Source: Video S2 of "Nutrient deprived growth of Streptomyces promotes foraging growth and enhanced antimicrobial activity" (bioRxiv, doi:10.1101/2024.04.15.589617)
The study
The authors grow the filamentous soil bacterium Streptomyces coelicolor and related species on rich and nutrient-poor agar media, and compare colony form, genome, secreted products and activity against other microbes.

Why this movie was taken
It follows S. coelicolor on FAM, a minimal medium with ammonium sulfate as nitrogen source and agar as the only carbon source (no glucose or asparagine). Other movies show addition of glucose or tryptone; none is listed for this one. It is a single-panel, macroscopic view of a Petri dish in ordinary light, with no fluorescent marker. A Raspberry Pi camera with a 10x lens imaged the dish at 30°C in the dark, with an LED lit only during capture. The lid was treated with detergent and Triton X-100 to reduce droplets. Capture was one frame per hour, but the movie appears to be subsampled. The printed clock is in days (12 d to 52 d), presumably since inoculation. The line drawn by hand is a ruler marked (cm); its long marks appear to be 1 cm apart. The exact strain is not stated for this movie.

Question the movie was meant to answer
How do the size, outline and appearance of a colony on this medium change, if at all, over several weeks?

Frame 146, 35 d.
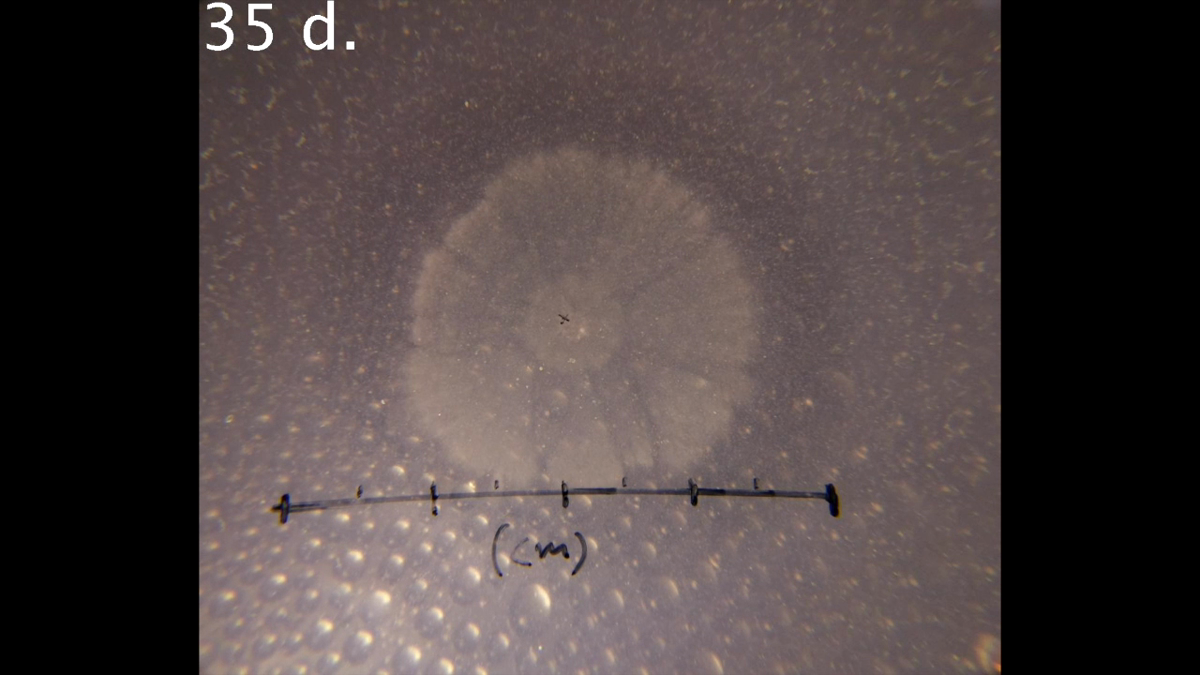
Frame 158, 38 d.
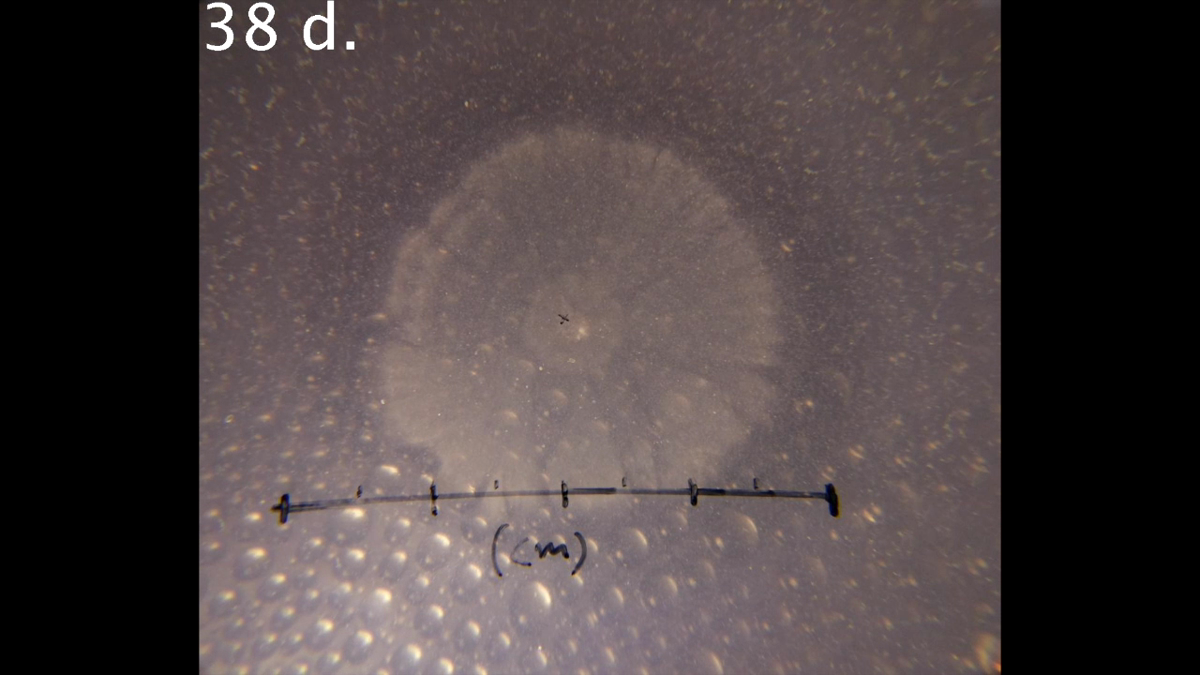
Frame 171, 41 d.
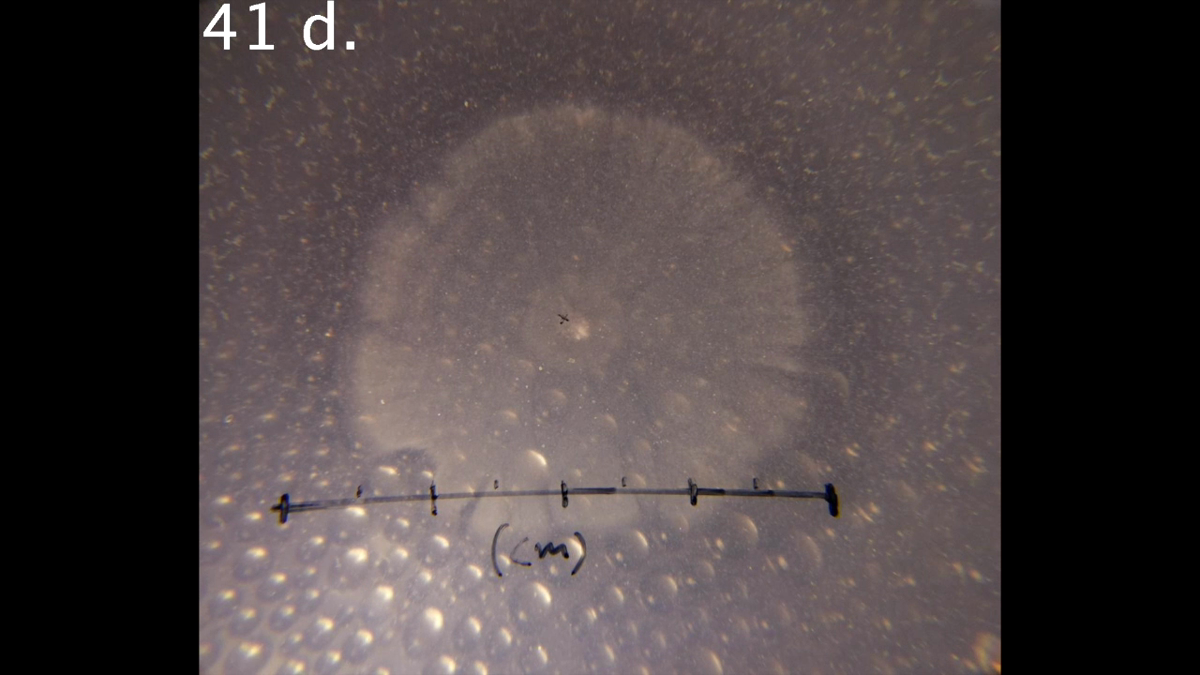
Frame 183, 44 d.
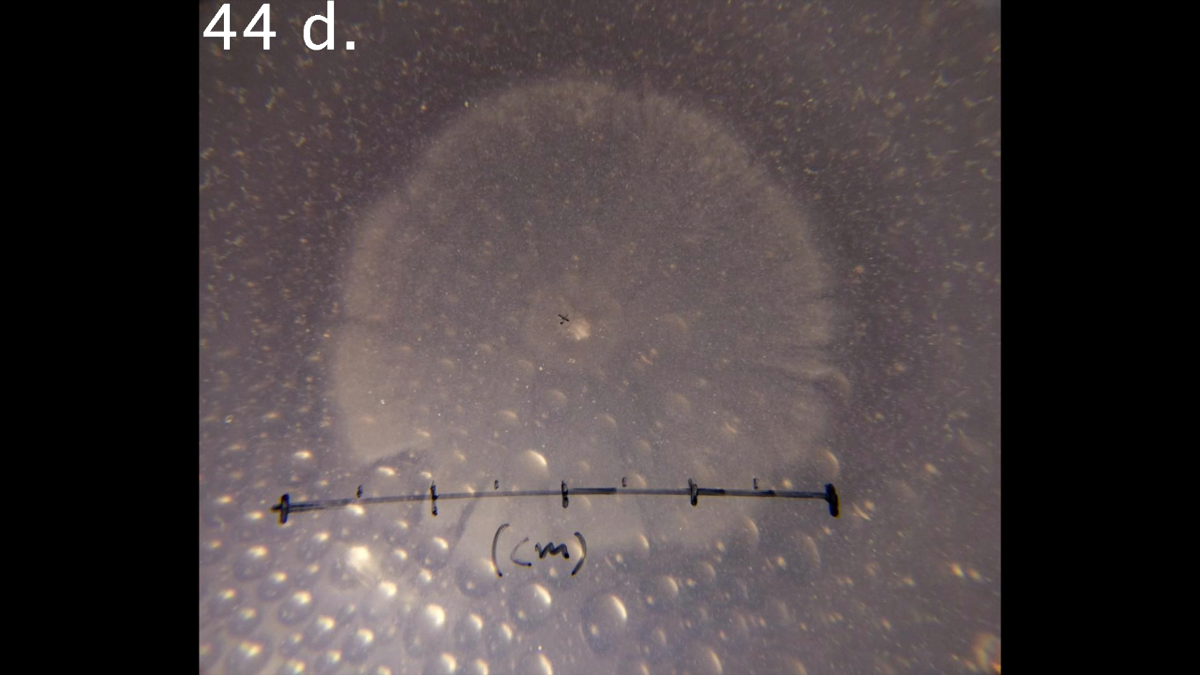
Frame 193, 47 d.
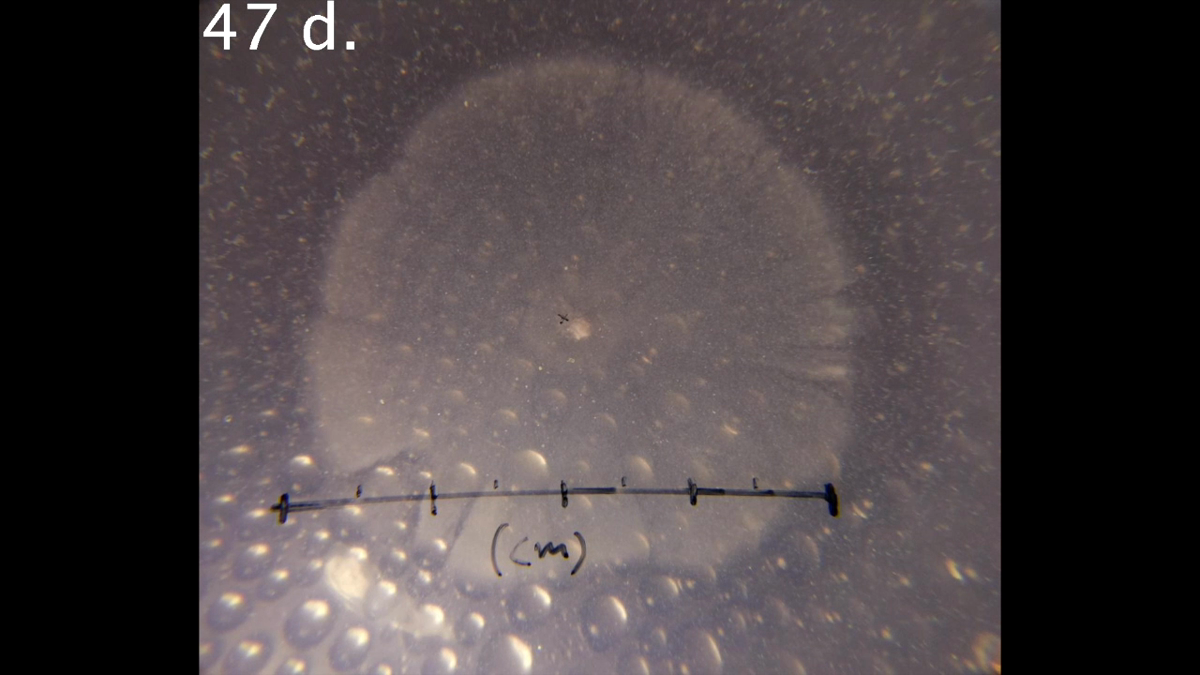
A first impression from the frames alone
A compact secondary growth arises in the oldest, fading mycelium, stops near 1.6 mm or a little more, then reddens. Seen: a pale fleck appears at about day 32, reaches about 1 mm by day 38 and about 1.6 mm by day 47, hardly widens afterward, and becomes reddish with a dark red core by day 52. It stays in one place while everything around it fades. Known: S. coelicolor can make red prodiginines and the pH-dependent pigment actinorhodin. Inference: possible identities are regrowth on material from lysed hyphae, a papilla of a mutant that uses dead mycelium, dense aerial growth, or a contaminant. Its arrest before reddening suggests that a local food supply ran out and development followed. Being single rather than spread over the disc favours a rare founding event such as a mutation.

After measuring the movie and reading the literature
Late, compact growths appear in a starving colony
In one Streptomyces colony living on agar alone, a compact pale growth appears at the month-old inoculation site, spreads about ten times more slowly than the colony edge, levels off near 1.8 mm and turns red-brown, while a second such growth starts about 5 mm away around day 44 and has not reddened by day 52.

What cannot be tested comes first: nothing here identifies the organism, genotype, food or pigment, and no other movie follows an unfed FAM colony. The evidence is 2 foci in 1 colony, and only 1 of 2 completes the described sequence.

At the edge of a faint ridge where the spores were placed, a bright focus becomes distinct at about day 30-31. Its diameter at a fixed threshold rises from 0.36 mm to 1.70 mm by about day 43.5, then stays near 1.8 mm. An off-centre core turns darker and red-brown, with red/green relative to background reaching 1.17, while 150 control positions never exceed 1.042 in the sampled frames.

A second round cream spot, about 5 mm away and just outside the day-12 disc, starts near day 44, reaches 0.8 mm and shows no reddening. The foci spread at about 0.04-0.06 mm/day in radius, the colony at about 0.5. Both brighten smoothly, whereas droplets jump.

Several measurements go against the first reading. The spot is not single, so the argument for one rare mutation fails. The site already had pale points and was slightly pink. Weak reddening begins by about day 37, while the spot is still growing; only the strong phase follows the plateau. At a higher threshold the apparent size shrinks late.

I favour slow local regrowth or surface differentiation of the same organism. The paper reports patches of hyphae at the inoculation site and occasionally elsewhere, and nutrient-dependent aerial growth and pigment at that site; its 15-week plate carries compact dark dots and pale crusts there. Linking those to these spots is inference. A late start and a focus outside the early disc fit poorly with leftover glycerol alone. Mutant papillae remain possible, since mutants concentrate in S. coelicolor centres and microcolonies emerge in ageing B. subtilis. A contaminant is not excluded, mainly for spot 2: a mould did contaminate the authors' FAM plates, although S. coelicolor inhibits it. Reddening fits prodiginines in dying mycelium, untested.

The paper's Fig 2D shows both spots at day 52, without comment and almost without colour. What is left as new is a time course in one colony, and a modest one. Picking and sequencing both spots and the surrounding disc, with replicate plates inoculated from water and glycerol stocks, would decide.

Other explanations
1. Papilla of a mutant clone, about 0.2. For: discrete late foci; mutants are more frequent in the centre of S. coelicolor colonies and rise with age. Against: the singleness argument fails (2 foci); spot 1 sits on inoculum texture with several bright points. The paper found no terminal deletions in sequenced foraging sectors, with point mutations in three genes, but such spots were not sequenced. Untested.

2. Contaminant colony, about 0.15. For: spot 2 is round, sharp, cream and uncoloured, and a contaminating Penicillium citrinum did grow on the authors' FAM plates. Against: S. coelicolor inhibits that mould out to a mean 4.3 mm on FAM, and both spots lie inside the colony; B. subtilis and E. coli did not grow on FAM, nor the Aspergillus isolate. Not excluded, especially for spot 2; the two spots need not be the same thing.

3. Droplet or lid object, about 0.03. Against: smooth growth. The asymmetry test did not separate spots from small flecks, so it gives no support.

4. Camera colour drift, under 0.03: 150 controls stay near 1.00.

5. For the colour only, about 0.15: shading, sporulation or collapse of the core instead of pigment, since it darkens as well as reddens.

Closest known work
Nearest: source preprint 10.1101/2024.04.15.589617, opened. Same: species, FAM, patches of hyphae, aerial growth and pigment at old inoculation sites. Left as new: only the time course in one colony (day 30 start, slow spread, plateau, later strong reddening) and a second late focus.
PMC6722413, opened: microcolonies emerge over B. subtilis colonies from about day 15, with mutations shown; differs in genus and in proof.
PMC11923614, opened: S. coelicolor mutants rise with age and are more frequent in the colony interior; it suggests possible cryptic central growth; no visible papillae in the passages read.
PMC1249576, opened: in S. antibioticus, live segments regrow as islands after an early death round (0.9 mm islands with dilute inoculum); hours rather than weeks.
PMC6087738, opened: prodiginines follow cell death in S. coelicolor; hours on R2YE; our pigment is unidentified.
PMC4183559, opened (abstract passage only): acetate supports mutants in ageing colonies.
PMC13538131, opened: review that describes foraging; passages read mention no such spots.

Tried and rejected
Droplet, drift and white-balance drift rejected. Half-maximum area not used before frame about 125, when it picked up disc texture. First S3/S4 crops missed the centre, redone. A single-line edge estimate failed at frame 216, replaced by 24 upper rays. Shape asymmetry did not distinguish spots from flecks. The claims of a single spot and of strict arrest before reddening were dropped.

